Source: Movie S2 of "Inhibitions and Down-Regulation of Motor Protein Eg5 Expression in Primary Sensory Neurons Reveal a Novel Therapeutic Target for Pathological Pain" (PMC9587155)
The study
The authors block Eg5 (kinesin-5, kif11) with the inhibitor monastrol or with an shRNA virus, in rats and in cultured rat dorsal root ganglion (DRG) neurons, and test what this does to pain behaviour and to the heat- and capsaicin-sensitive channel VR1 (TRPV1).

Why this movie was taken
It is one of a pair, vehicle and monastrol, showing VR1 transport in axons of cultured DRG neurons. By file order this is probably the monastrol one, but no label in the frames confirms it. The neurons carry an AAV9 virus expressing VR1 fused to mCherry (red), so red spots report VR1-mCherry vesicles. Single panel. In the matching figure, anterograde is towards the left; the movie itself has no direction mark. The methods give 360 images, 5 s apart, 40 ms exposure; the file has about 95 distinct frames, so its real interval is unsure. No clock or scale bar.

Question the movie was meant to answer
Do VR1-mCherry vesicles move along the axon, in which direction and how fast, under this treatment?

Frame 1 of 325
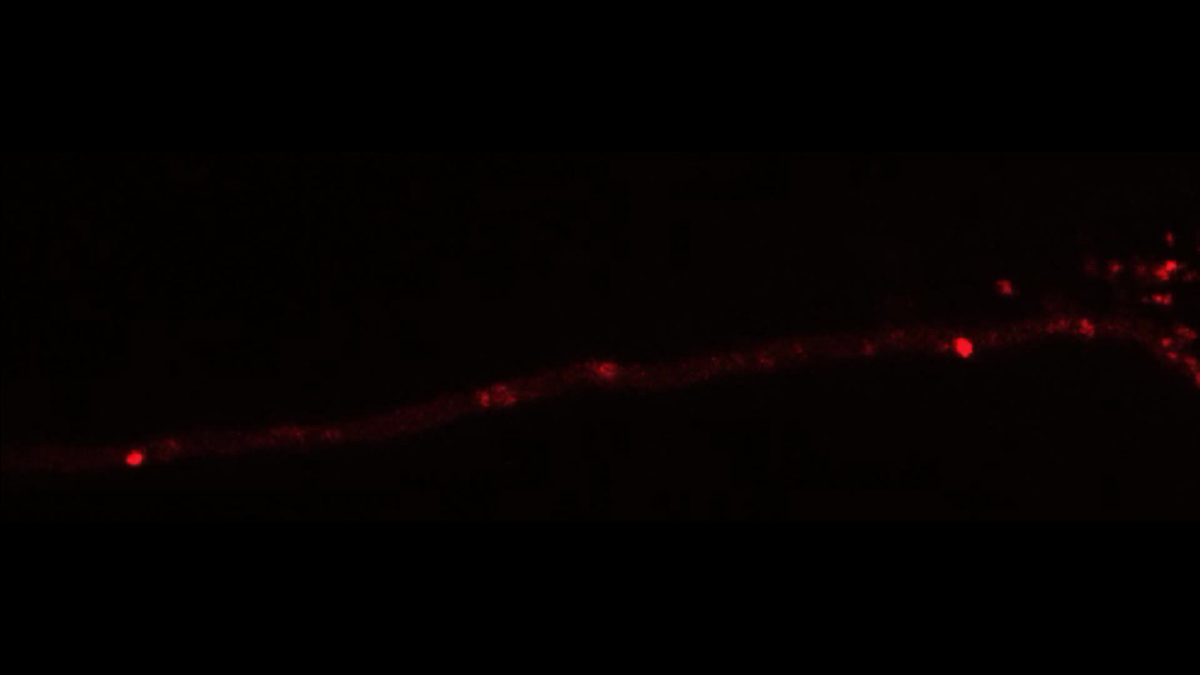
A sensory neuron's axon crosses the field here, carrying the heat- and capsaicin-gated channel VR1 as membrane cargo. In DRG neurons the channel is made in the cell body, packed into vesicles, and pulled outward by kinesins along microtubules whose plus ends point away from the soma; dynein brings cargo back. This supply helps set how many channels reach the endings that detect noxious heat. Eg5 is not a classic vesicle carrier: in other neurons it crosslinks microtubules and restrains their sliding. Monastrol, probably present here, blocks its motor activity, so any effect on VR1 traffic could be indirect, through the tracks or cargo loading.

At this moment VR1-mCherry is unevenly distributed. A weak signal fills the shaft, probably small unresolved carriers or channel in the ER and plasma membrane. Two compact, very bright spots and several dimmer clusters stand out along it. The brightest may be large endosomes, lysosomes or overexpressed protein aggregates rather than single transport vesicles. Many puncta crowd one end, perhaps toward the soma if the figure's orientation applies, though no cell body is identifiable. One spot lies off the shaft, perhaps in another process or debris. A single frame cannot show which carriers are moving.

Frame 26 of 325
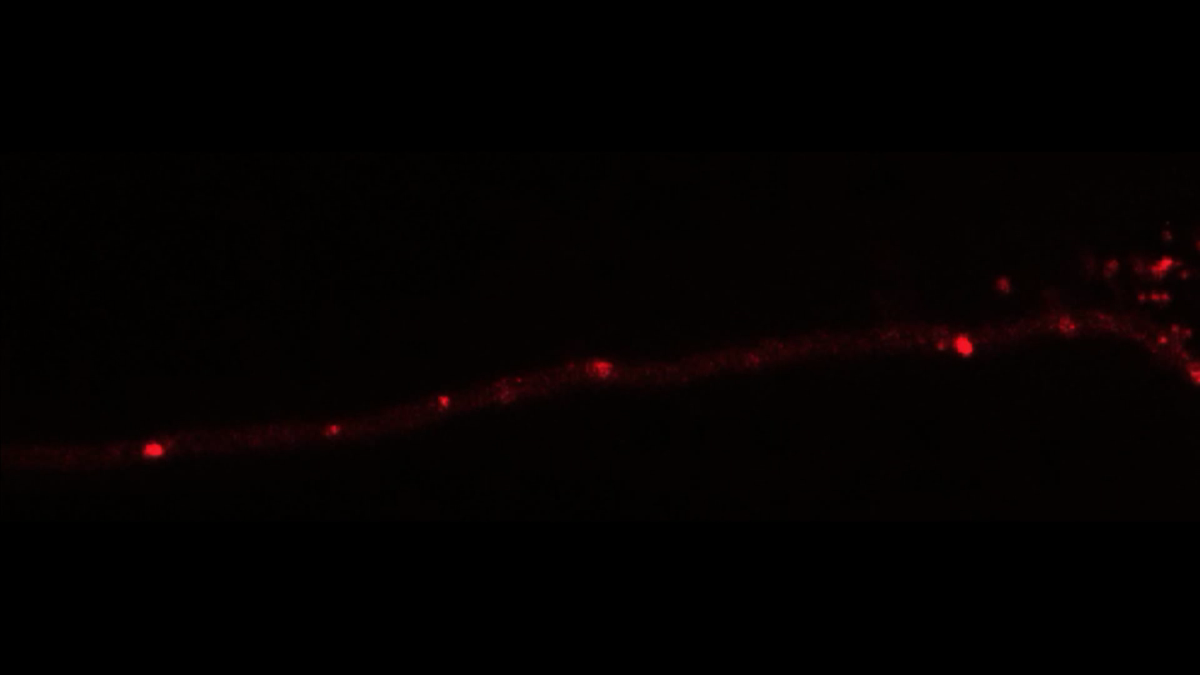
The axon is moving some of its VR1 cargo while other carriers stay parked. The very bright carrier far from the crowded end has shifted about one body-width toward that end, while its equally bright counterpart near the crowded end has held its place, so drift of the whole axon cannot explain the step. If the figure's orientation applies, this is a short retrograde move, probably dynein pulling a large endosome or lysosome, although a brief back-and-forth would look the same.

The mid-axon cluster has lost its compact part, and a sharp VR1-mCherry spot now lies just beyond it, away from the crowded end. A vesicle may have left the cluster in the anterograde direction, perhaps on a kinesin, but the path was not captured. Another small spot stands out farther along, where only dim signal lay before, so a carrier either arrived or came into focus. Traffic therefore persists in both directions, perhaps, but speeds cannot be judged, and any effect of monastrol needs the vehicle movie.

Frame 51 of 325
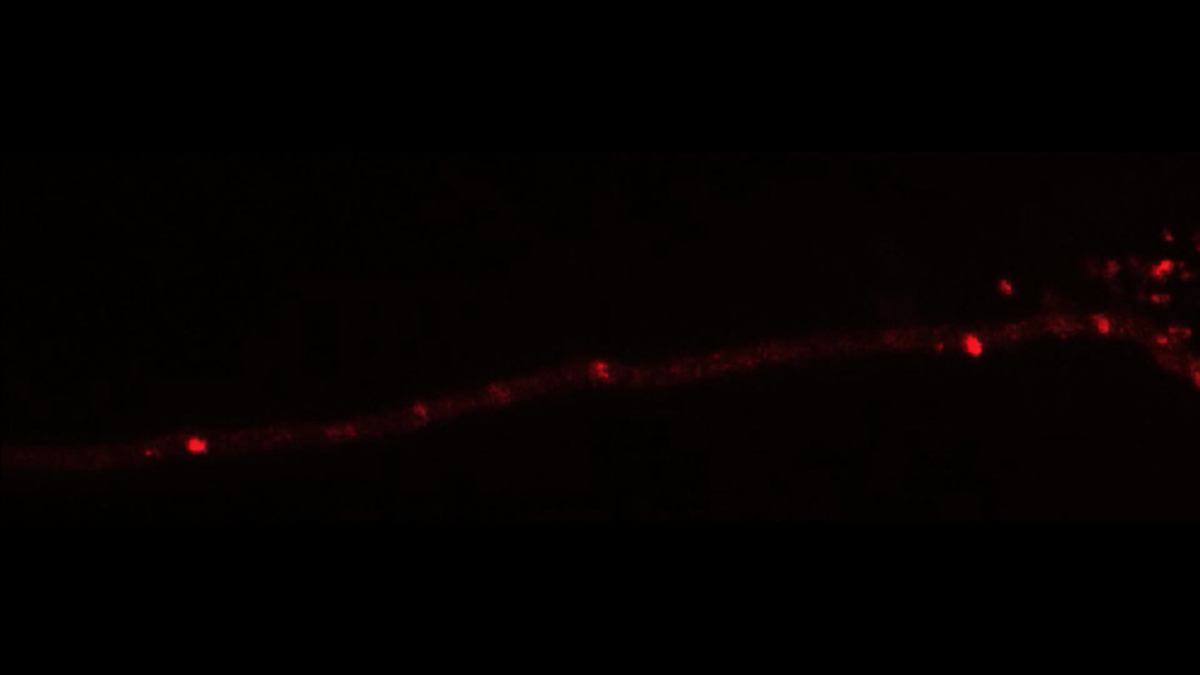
The axon's largest VR1 carrier is making net progress toward the crowded end. It has moved about two body-widths further in the same direction as before, so simple back-and-forth jitter now looks less likely. If the figure's orientation applies, this is retrograde transport, probably dynein hauling an endosome or lysosome. Nothing moves until late in the interval, but those images look repeated, so a true pause and a speed cannot be read from them.

Its bright counterpart, earlier described as parked, has also edged about half a body-width the same way, away from a small neighbour that stayed put. A compact spot now lies nearer the crowded end, perhaps the carrier that was just behind it. The sharp mid-axon VR1-mCherry spot is gone, and a dimmer one sits slightly beyond, possibly after a short anterograde step. A tiny punctum near the large carrier's old place may have been left behind or arrived separately. The central cluster remains anchored.

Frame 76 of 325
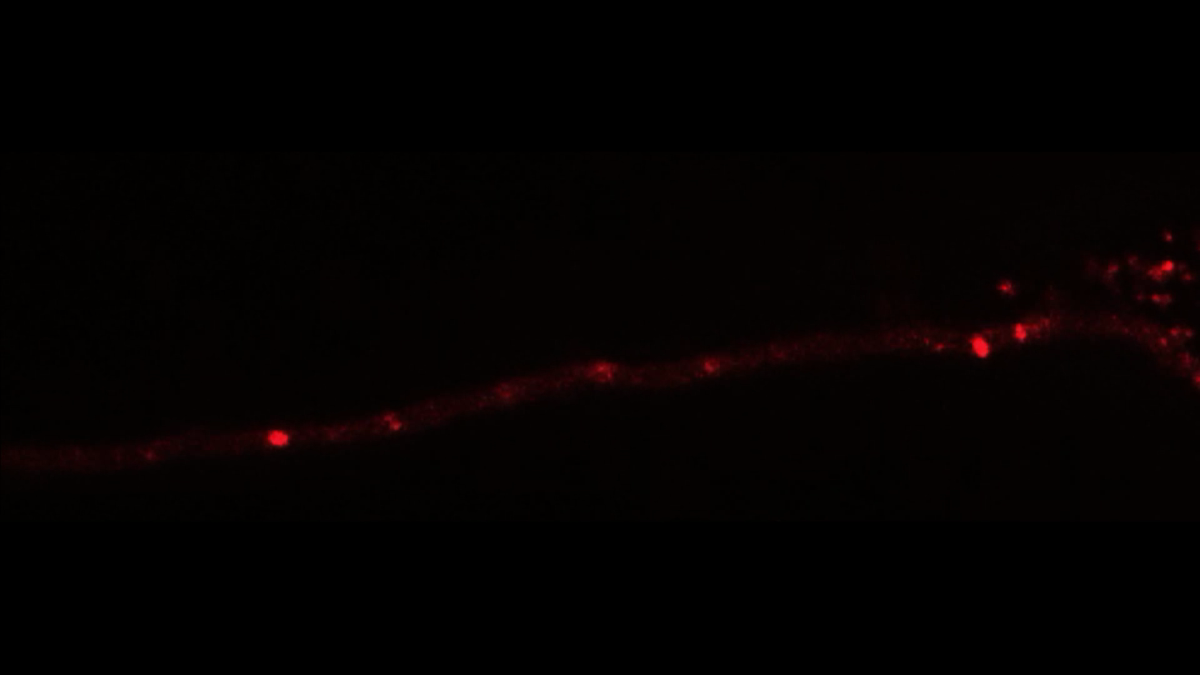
The axon is carrying VR1 cargo in both directions, with the largest carrier making its longest run so far. It has gone about four body-widths further toward the crowded end, staying compact. Three successive displacements the same way make random jitter unlikely and favour sustained, motor-driven transport, retrograde if the figure's orientation applies and then probably by dynein. Its bright counterpart has crept only a fraction of its width, as if tethered or caught in a tug-of-war between opposing motors.

Other carriers seem to go the opposite way. The spot near the crowded end has vanished, and a similar one now sits just beside the bright counterpart; the mid-axon spot reappears slightly farther out. Both fit anterograde steps, though identities are inferred across a jump, since images before it look repeated. The central cluster has become more diffuse, and a new punctum lies on its crowded-end side, perhaps released from it. Any monastrol block is therefore incomplete here, but slowing cannot be judged.

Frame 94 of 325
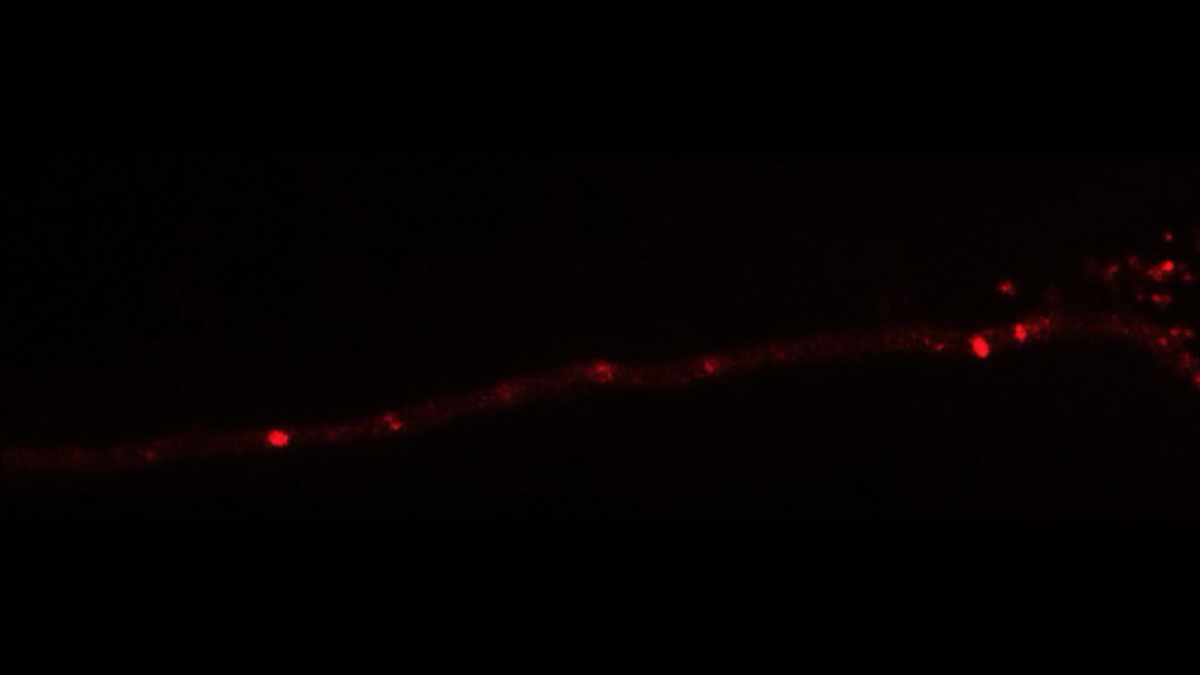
The axon shows no visible VR1 transport over this interval. The large carrier stays where its last run ended, its bright counterpart and the small spot beside it keep their spacing, and the mid-axon cluster and dimmer VR1-mCherry puncta all hold their places.

This is weak evidence for a biological pause. Even the faint speckle along the shaft, where small carriers would be expected to shift between exposures, keeps nearly the same pattern, so these images are probably one exposure repeated. If they were truly separate time points, every carrier would have stalled at once, which is unlikely for vesicles moved by independent motors unless ATP or the microtubule tracks failed. The stillness should therefore not be credited to monastrol, and it cannot show whether the large carrier has stopped or is still being pulled toward the crowded end.

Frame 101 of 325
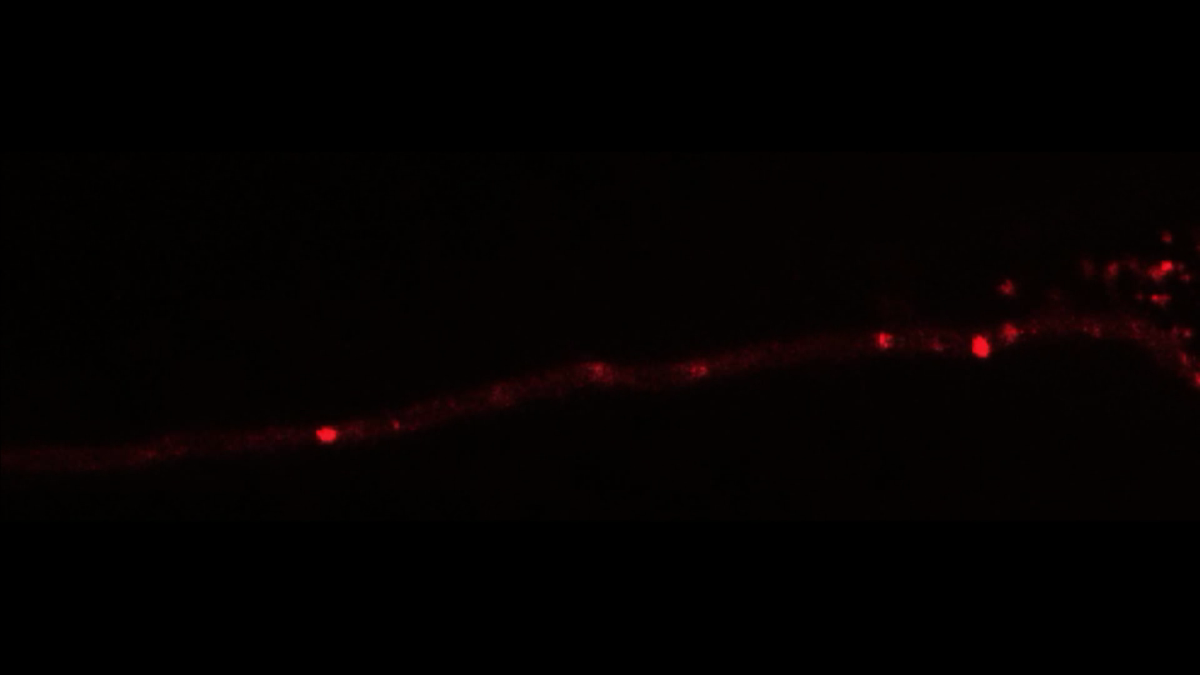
VR1 transport is still running in both directions, so the stillness of the last note was not a stalled axon. The large carrier has gone between two and three more body-widths toward the crowded end, its fourth displacement the same way. That persistence again favours a motor pulling one way, probably dynein if this is retrograde.

A sharp spot now lies about five body-widths beyond the bright counterpart, away from the crowded end. It is close in size to the compact spot that sat just behind the counterpart and holds about three-quarters of its VR1-mCherry signal, so one vesicle making a long anterograde run, probably on a kinesin, is the simplest reading. However, a broader spot still lies almost where the compact one was, only about half a body-width farther out. It may be the diffuse cargo that trailed the vesicle, now moved up to the counterpart. If it is instead the same carrier, hardly moved, the sharp spot came from elsewhere. On the first reading, the counterpart, which has not moved, does not block the tracks.

The punctum on the crowded-end side of the central cluster has shifted only slightly outward. The paired cluster ahead of the large carrier has shrunk to one small dot, through departure or defocus.

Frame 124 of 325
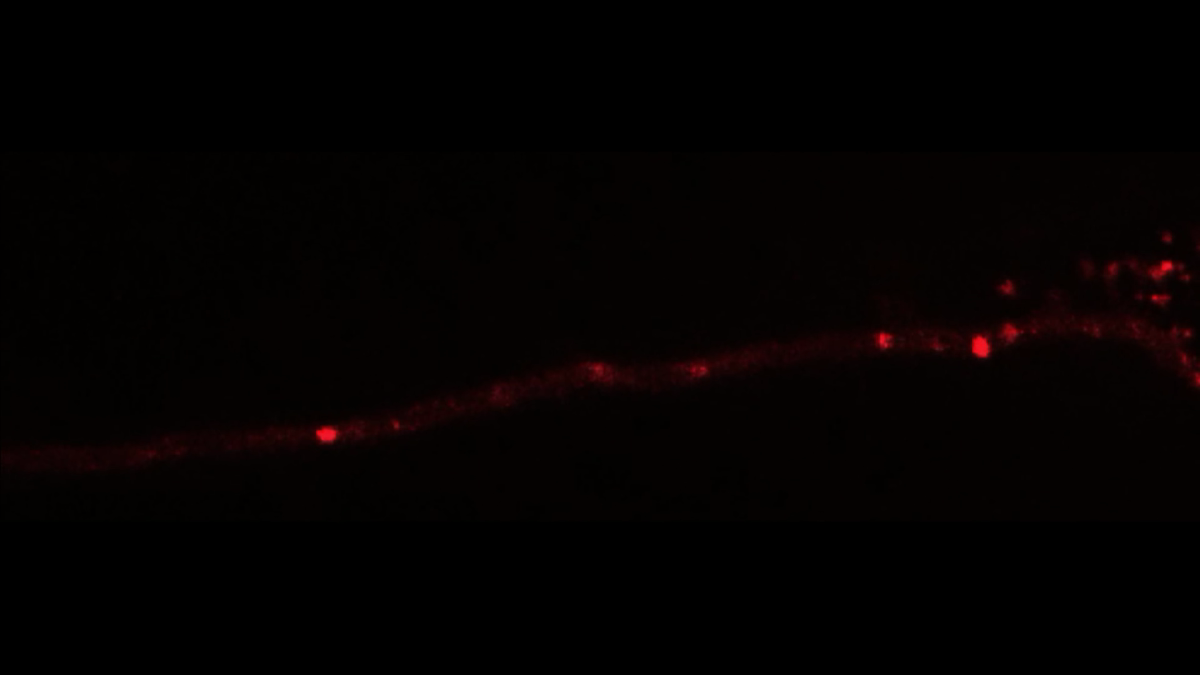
The axon shows no VR1 transport that can be resolved over this interval. The large carrier has not advanced toward the crowded end, the sharp VR1-mCherry spot beyond the bright counterpart has not run further outward, and the counterpart, the mid-axon clusters and the faint shaft speckle all keep their places.

As with the earlier still stretch, opposite-moving carriers stopping together is better explained by a repeated exposure than by a shared failure of ATP or microtubule tracks, so this is not evidence of a monastrol block. It also means that the large carrier's apparent stop-and-go travel may owe much to how the movie was assembled: its displacements are real, but its pauses are not measurable here. Whether the sharp spot has halted after its presumed anterograde run, or is still moving, is equally open until a new exposure appears.

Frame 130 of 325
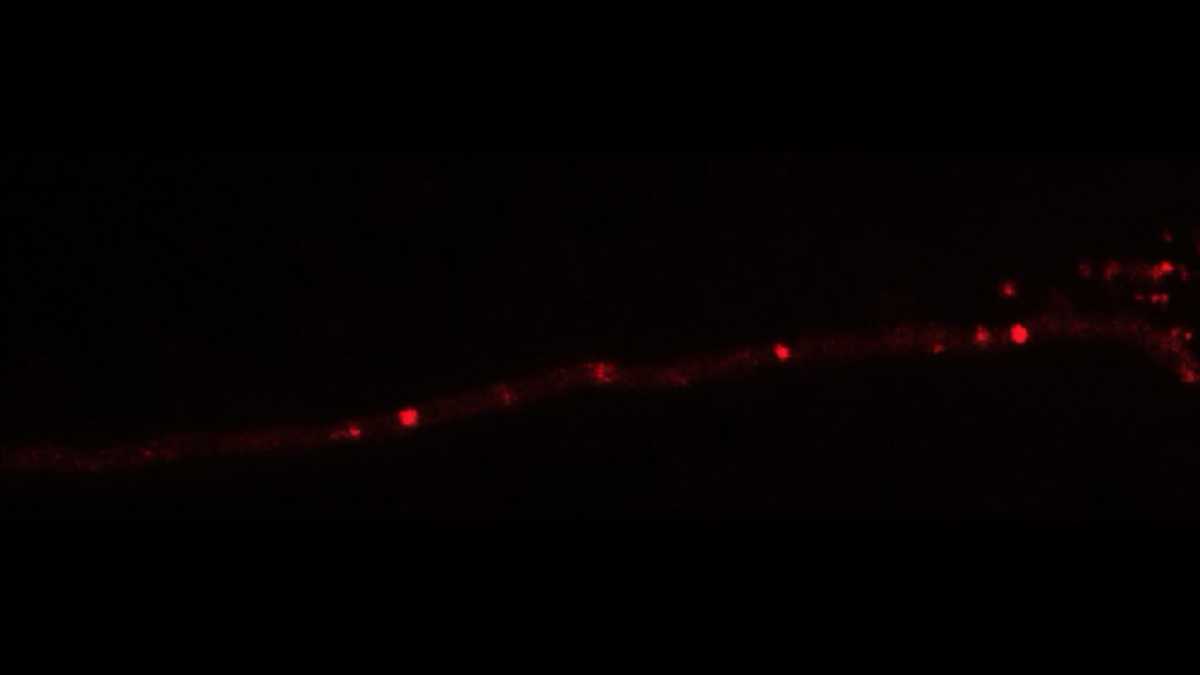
The axon is now moving both of its largest VR1 carriers toward the crowded end. The leading question for the big carrier is settled: it was still being pulled, and has gone about four more body-widths. Its bright counterpart has moved about two body-widths the same way, so the earlier reading of it as tethered was too strong; a tug-of-war that the same motor side has now won fits better, probably dynein if this is retrograde. The central cluster and the off-shaft spot stay put, so the axon itself has not slid.

The counterpart seems to have traded places with the dimmer spot that lay just ahead of it: the large body is now on the crowded-end side, and a small compact spot sits where the counterpart was. Opposing carriers passing on different microtubules would explain this, although the small spot could be stationary cargo that the counterpart had covered, or a piece it left behind. Farther out, the sharp VR1-mCherry vesicle is gone from its place and a similar spot lies about five body-widths farther from the crowded end, which fits a continued anterograde run. The nearby mid-axon spot has also faded and could instead have moved the other way. A punctum with a faint tail now trails the large carrier, perhaps the small dot formerly ahead, passed on the way. All this appears in one jump, so speed remains unknown.

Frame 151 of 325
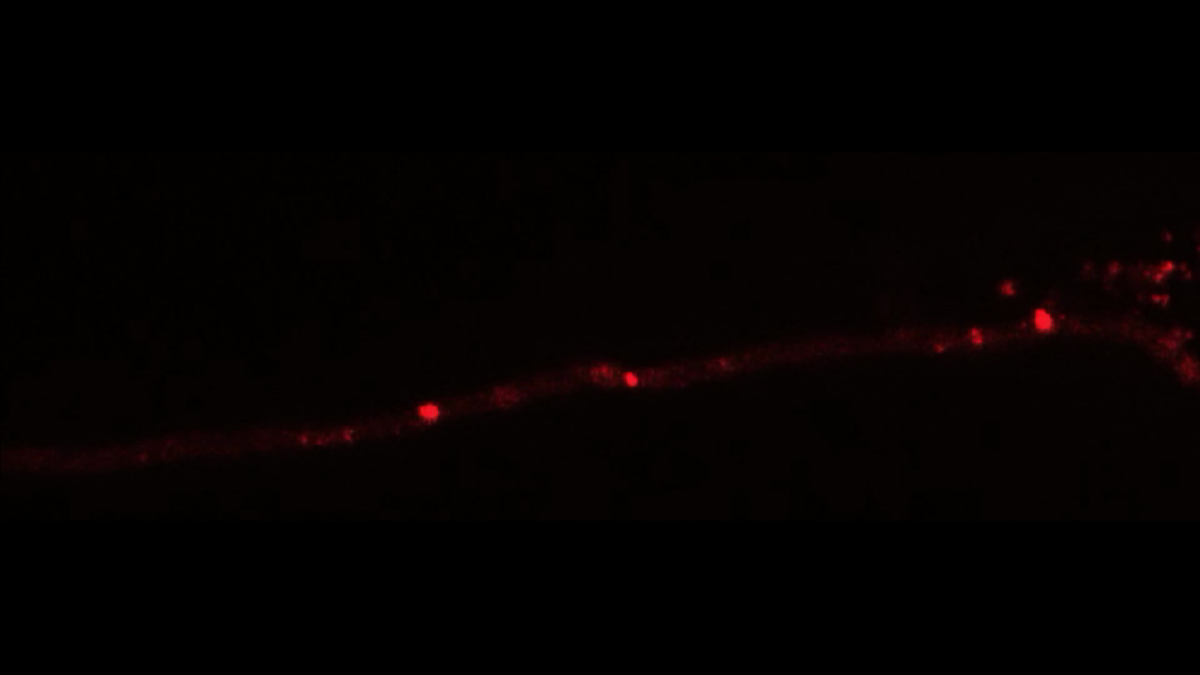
The axon is moving VR1 cargo both ways at once. The clearest case is probably the sharp VR1-mCherry vesicle: a spot of the same size and signal now sits just short of the central cluster, seven to eight body-widths farther from the crowded end. It continues the direction of its two earlier inferred runs, so the alternative raised last time, a mid-axon spot moving the other way, looks weaker. A sustained kinesin-driven run fits best if this is anterograde. The central cluster has dimmed slightly, but it has lost far less signal than this vesicle holds, so it is an unlikely source.

Both large carriers have gone about one more body-width the opposite way, probably on dynein. The one near the crowded end has also shifted to the shaft's edge, perhaps following microtubules into a side branch. The trailing punctum has spread into separate dots extending outward, suggesting its carriers are parting. Monastrol, if present, has stopped neither direction, but the single jump again hides speed.

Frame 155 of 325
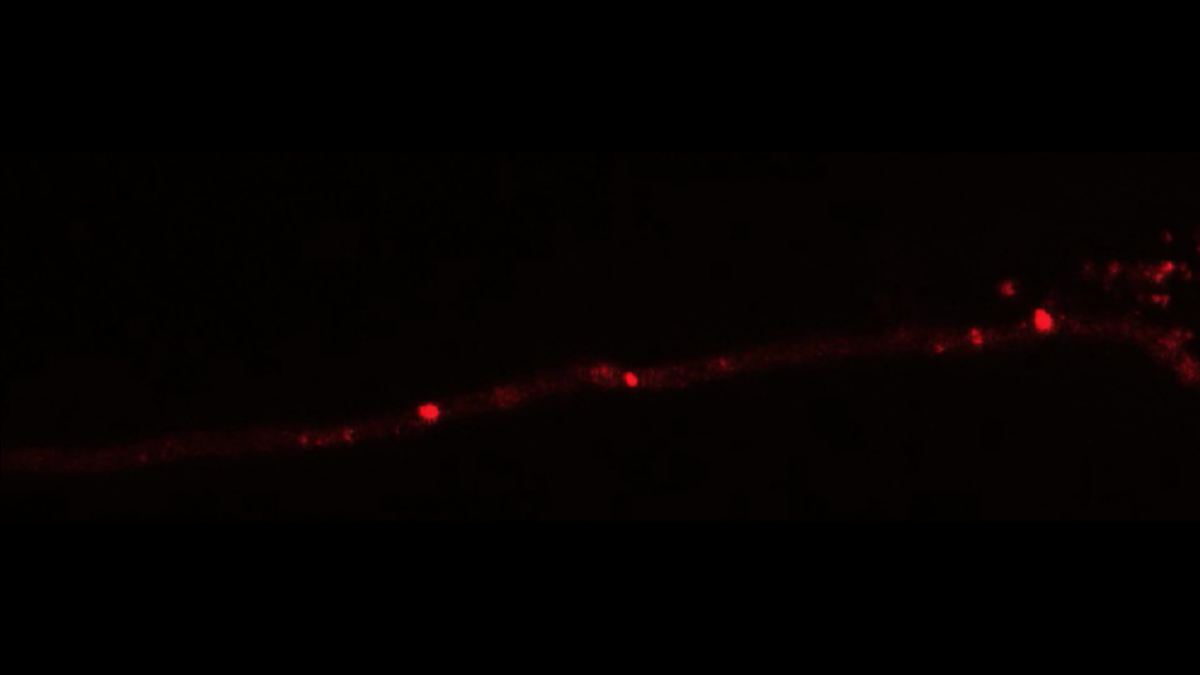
The axon shows no resolvable VR1 transport over this short interval. Both large carriers, the sharp VR1-mCherry vesicle beside the central cluster and the separate dots trailing the large carrier all keep their places, and so do the puncta at the crowded end. The fine speckle along the shaft also keeps its pattern, so, as in the earlier still stretches, this is probably one exposure repeated rather than a stall of kinesin- and dynein-driven cargo together.

The stillness therefore says nothing about monastrol. It also leaves open whether the sharp vesicle has docked at the central cluster or is only passing it on an outward run, and whether the carrier at the shaft's edge is entering a side branch. Only a new exposure can separate these.

